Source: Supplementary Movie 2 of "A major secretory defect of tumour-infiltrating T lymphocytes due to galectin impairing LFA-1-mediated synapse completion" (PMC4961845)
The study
The authors isolate CD8 T cells from patients' tumour ascites and compare them untreated or after treatment with LacNAc, a sugar that competes for binding to galectin and detaches galectin-3 from the cell surface. They examine how the T cells interact with target cells.

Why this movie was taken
It is the LacNAc-treated half of a pair; the other movie shows untreated T cells from the same patient (LB3450). Target cells are EBV-transformed human B cells pulsed with bacterial superantigens, labelled with CMTMR (red) and attached to the poly-D-lysine-coated floor of a microfluidic chamber. T cells are labelled with CFSE (green) and were left to interact with the targets for 30 min. Both dyes only mark cell identity. Pre-warmed medium is then pushed through the chamber at a pressure raised in 0.1 bar steps; the printed label gives the pressure, from 0.5 to 2.0 bar. Single panel, fluorescence over a grey transmitted-light image, one frame every 4 s, 73 frames. Scale bar 10 µm.

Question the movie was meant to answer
What happens to the T cells and their contacts with target cells as the flow pressure rises, and at what pressures?

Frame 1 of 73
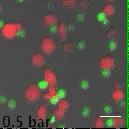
These are CD8 T cells from a patient's tumour ascites, treated with LacNAc to strip galectin-3 from their surface and mixed with superantigen-pulsed EBV-B cells. The superantigen bridges MHC class II on the B cell to the T-cell receptor, so many T cells can be triggered whatever their peptide specificity. In cytotoxic T cells generally, receptor signalling activates the integrin LFA-1, which grips ICAM-1 on the target and, coupled to actin, bears force in the synapse and directs killing [PMC9184626]. On T cells from tumours, galectin-3 is proposed to cluster glycoproteins into a lattice that slows the T-cell receptor, which LacNAc would release [PMC3759179]; trapping of LFA-1 in the same way is my guess. The rising flow tests how much drag two sets of bonds withstand: T cell to target, and each cell to the poly-D-lysine floor.

At 0.5 bar, after 30 min of interaction, roughly half of the CFSE-labelled T cells abut CMTMR-labelled targets, singly or in a mixed cluster where several T cells sit among B cells. The others stand alone, presumably resting on or stuck to the coated floor, so they could detach at different pressures from those held by targets. Most T cells are compact and round, with little visible spreading over their targets. Touching does not prove a mature synapse, and the dye overlap in the cluster probably reflects cells lying over one another. One frame cannot show which contacts bear load.

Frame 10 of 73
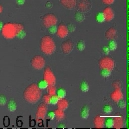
Most T cells hold their ground at 0.6 bar, whether or not they touch a target. The bonds to B cells, and those to the floor, still exceed the drag, so nothing here yet separates synapse strength from adhesion to poly-D-lysine.

One small CFSE-labelled body, a small T cell or fragment, is the exception. It slips from its T-cell neighbour at 0.5 bar, lodges beside a B cell, then at 0.6 bar passes it and moves on from the next T cell. It covers about 12 µm in 12 s or less, several times faster than T cells usually crawl, so flow is probably carrying it, slowed by transient bonds. The B cell did not retain it.

Some isolated T cells lengthen or shift about 1 µm the same way, probably straining under drag, although focus also changes. The small T cell at the mixed cluster's edge changes shape and position but stays, suggesting a loose tether.

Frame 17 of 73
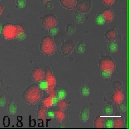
Target anchorage gives way before most T-cell contacts do. Between 0.7 and 0.8 bar a B cell flanked by two T cells creeps about 3 µm downstream, squeezes against two other B cells, then vanishes within one 4 s interval at 0.8 bar. Both T cells stay, so neither contact held this target; one T cell still abuts another B cell. Slow sliding then abrupt loss suggests floor bonds failing and re-forming until drag wins, and that poly-D-lysine holds some targets less firmly than others.

A second B cell slides about 6 µm and lodges against the mixed cluster beside a T cell, a contact made by flow rather than by T-cell search.

The small CFSE-labelled body has gone by the first 0.7 bar frame. Every T cell lying wholly in view remains, although one isolated cell shifts about 2 µm downstream, a target-bound one slips about 1 µm while keeping contact, and one cut by the downstream edge is slowly sliding out. So far, floor-held and target-held T cells resist similarly.

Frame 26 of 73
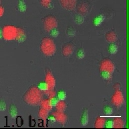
The first full-sized T cells let go at 0.9 to 1.0 bar, and the first to go fails at its target. A T cell that has abutted a B cell since 0.5 bar slides about 3 µm downstream over 0.8 to 0.9 bar, parts from that target, which barely moves, and disappears at 0.9 bar. Neither its target contact nor its floor bonds held it. An isolated T cell goes just after the step to 1.0 bar. Another isolated one slides about 3 µm downstream, and one stretches with its tapered end upstream, probably held by remaining floor tethers.

Targets are still being lost too. The B cell that flow had lodged against the mixed cluster is swept off at the step to 0.9 bar, while its T-cell neighbour stays on an older target. Such a brief contact had probably not built a strong bond.

At 1.0 bar a B cell sliding from upstream reaches a T cell–target pair, and both B cells vanish within 4 s. The T cell remains, elongated toward its lost target, so its floor bonds outlasted that contact; collision may have helped break it. The other clear pairs hold, so target contacts already differ widely in strength.

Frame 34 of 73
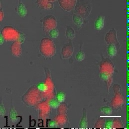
The T cells in view ride out the rise from 1.0 to 1.2 bar: every full-sized one stays, so the losses at 0.9 to 1.0 bar did not start a general release. Upstream, some are failing, since a CFSE-labelled cell appears at the field's upstream edge at 1.1 bar and is gone within about 8 s.

Targets again yield more. At 1.1 bar a B cell wedged between a T cell and a brighter B cell swings about 8 µm downstream, mostly within 4 s, then hangs there, elongating. The T cell barely moves, so that contact slid or peeled, and what still holds the B cell is unclear.

Drag is also deforming cells. The cluster's upstream B cell slips about 2 µm, its T cell following in contact, and another target trails a lengthening process past its T cell, probably drawn-out membrane. Several isolated T cells slip 1 to 2 µm, some with thin upstream strands, probably tethers; most target-bound ones move 1 µm or less, weakly supporting target-aided retention.

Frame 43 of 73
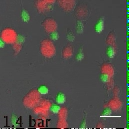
The mixed cluster is being pulled apart, and once again a target yields before its T cell. Its upstream B cell, drawn into a spike by a floor anchor, thins at 1.3 bar, then lets go by the first 1.4 bar frames; its body ends up against the B cell downstream. The T cell on its flank slips only 1 to 2 µm and stays against the larger B cell, so that contact, the floor or both held it better than the lost one. A second cluster T cell slides 2 to 3 µm, parting from its T-cell neighbour.

More T cells leave at 1.3 bar. One at the downstream edge is flanked by two targets; the target on one side disappears, and the T cell goes within the next 4 s, leaving part of the other target behind, so that remaining contact did not hold it. Another, cut by the side edge, also vanishes, and the cluster's small T cell slides out downstream. At the edges, detachment and sliding look alike.

Two T cells without close targets slip about 3 µm, while clear pairs move about 1 µm, often together. This fits target-aided retention, though some unpaired T cells barely move. A B cell lengthening downstream also comes to rest on a T cell that had stood alone, a contact made by flow.

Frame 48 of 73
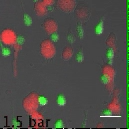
A target contact now seems to act as a hinge that slips without breaking. At 1.4 to 1.5 bar the mixed cluster's flank T cell moves about 5 µm around the large B cell, which shifts only 1 to 2 µm, and stays in contact. Its floor grip is clearly yielding, so the B cell probably carries part of the load. Another T cell, beside a bright B cell upstream, swings about 4 µm within 4 s at 1.5 bar, trailing a thin strand, probably a membrane tether.

The cluster's second T cell parts from its displaced B cell; when its other B-cell neighbour vanishes at 1.5 bar, it drops about 5 µm, suggesting lost support.

The hanging B cell draws out a process about 10 µm longer, steadily over 20 s, as if flow were pulling membrane and cytoplasm from it. An isolated T cell slides past the downstream edge, leaving only its tether visible. Most other pairs move 1 µm or less.

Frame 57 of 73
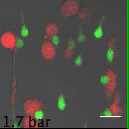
The remaining T cells hold on increasingly by drawn-out tethers, and target contacts slip or break. Hinged contacts are not all secure: the T cell that swung beside the bright B cell disappears within 4 s, still at 1.5 bar. At the upstream edge, two B cells vanish at 1.5 bar; the T cell between them lingers briefly and is gone by 1.6 bar, again outlasting its targets. The cluster's second T cell, having lost both neighbouring targets, leaves at the downstream edge.

The cluster's flank T cell moves another 7 µm or so around the large B cell to its sheltered downstream side, still touching it, so its bonds probably slide or break and re-form.

Isolated T cells slip 2 to 6 µm as upstream strands lengthen, most likely membrane tethers paying out. The hanging B cell extends about 13 µm more, its contents gathering downstream beyond a thin neck. Clear pairs mostly move under 2 µm, often together, again favouring target-aided retention. One faint T cell slides onto a B cell, a contact made by flow.

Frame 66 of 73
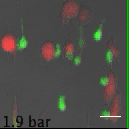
The T cells' hold on a target is now only as good as that target's own anchorage. The mixed cluster loses its downstream B cell late at 1.7 bar, as its flank T cell slips farther downstream; at the step to 1.8 bar, about 4 s later, that T cell and the large B cell vanish within the same 4 s interval. They may have left joined, after the T cell had travelled about halfway round this target without parting from it, but the departure itself is not resolved.

Other contacts slide without parting. One T cell stretches and slips about 6 µm along its larger B cell, staying attached after the upstream B cell slides down and vanishes at the step to 1.9 bar. The T cell that flow pushed onto a small B cell crosses to its downstream side, still touching.

A tethered T cell slides about 5 µm onto the T cell beside the bright B cell, and another thins into a streak. The hanging B cell's contents reach the downstream edge on a barely visible neck. Yet two isolated T cells move 1 µm or less, which weakens the case for target-aided retention: floor grip varies widely.

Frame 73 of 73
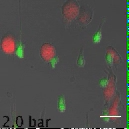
Some target contacts still hold at 2.0 bar, but as pivots rather than rigid junctions. Within 12 s at 1.9 bar, the T cell beside the central B cell swings about 5 µm to its downstream side, then hangs on by one end. The target barely moves and no floor tether is visible, so target bonds, perhaps including LFA-1–ICAM-1, probably carry much of the load.

Three more T cells are lost. The one behind the small B cell vanishes with it in the same 4 s, so they may have left joined. The T cell long held beside the bright B cell can no longer be made out once the tethered T cell has slid over it, so it was probably displaced; the newcomer slips another 4 µm on its lengthening strand. The streaked T cell catches against a T cell downstream, then goes at 2.0 bar.

About eight T cells remain, five beside targets, though flow brought two of those together, leaving three contacts from the start. Three isolated T cells also persist, so floor adhesion contributes. Losses since 0.9 bar were piecemeal. In the paired untreated field, no T cell touches a target after 1.8 bar, although about six persist on the floor. That fits stronger target contacts after LacNAc, but rests on one small field each.

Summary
CD8 T cells stripped of galectin-3 face rising drag while held by two sets of bonds: to superantigen-pulsed B cells, where T-cell receptor and LFA-1 probably contribute, and to the coated floor. Early on, both sets mostly hold, and B cells often fail first: by 64 s (0.8 bar) one has slid and been swept off while its flanking T cells stay. The first full-sized T cells detach at 0.9–1.0 bar, by about 100 s; one slides off its target first. From 1.2–1.4 bar (about 135–170 s) the mixed cluster comes apart, isolated T cells become teardrop-shaped, and more cells leave. By 1.7 bar (224 s) several T cells hang on strands, probably membrane tethers, while others slide around targets without letting go. The cluster's flank T cell and its large B cell vanish in the same 4 s at the step to 1.8 bar. At 2.0 bar (288 s) about eight of some two dozen T cells remain, five beside targets.

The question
As pressure rises, T cells stretch, slip and leave piecemeal, from 0.9 to 2.0 bar, with no single release pressure. Contacts end in several ways: the target is lost, the T cell slides off, or both vanish together; others slide or pivot and survive to 2.0 bar. Frames 1 and 17 show early holding and target loss, frames 43 and 57 stretching, sliding and detachment, and frame 73 the survivors. The movie answers partly, because 4 s intervals hide how pairs leave, floor adhesion keeps three isolated T cells, and flow made two of the five final contacts. In the paired untreated movie, no T cell in view touches a target after 1.8 bar, although about six of 14 persist on the floor. Overall retention is thus similar, and the difference lies in target contacts, as expected if LacNAc strengthens them. One small field each makes this suggestive only.

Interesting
First, T cells pay out upstream strands, one exceeding 20 µm by frame 73. Neutrophils under flow form load-bearing membrane tethers 2–30 µm long [PMC4928115], so these may be similar. Untreated T cells form strands too, so they do not depend on LacNAc. I am fairly sure of the strands, less of their nature; membrane and actin dyes, ezrin inhibition and an uncoated floor would test this.

Second, T cells move around targets without parting, as beside the large B cell (frames 43–57) and the central one (frames 57–73). An untreated T cell also slides round its target at 1.1–1.2 bar but is gone by 1.3 bar, so the sliding is not special to LacNAc; surviving it at 1.9–2.0 bar may be. Bonds may break and re-form, or receptors may slide in a fluid membrane. The mechanism is speculative; LFA-1 blockade, targets without superantigen, and single-molecule tracking with and without LacNAc would separate these.

Third, one B cell is drawn into a process over 25 µm long, its contents gathering beyond a thin neck (frame 57). This suggests a soft or damaged cortex. T-cell attack is possible but not needed, since a B cell touching no T cell also stretches in the untreated movie, though less far. A viability dye, perforin inhibition and targets flowed without T cells would tell.

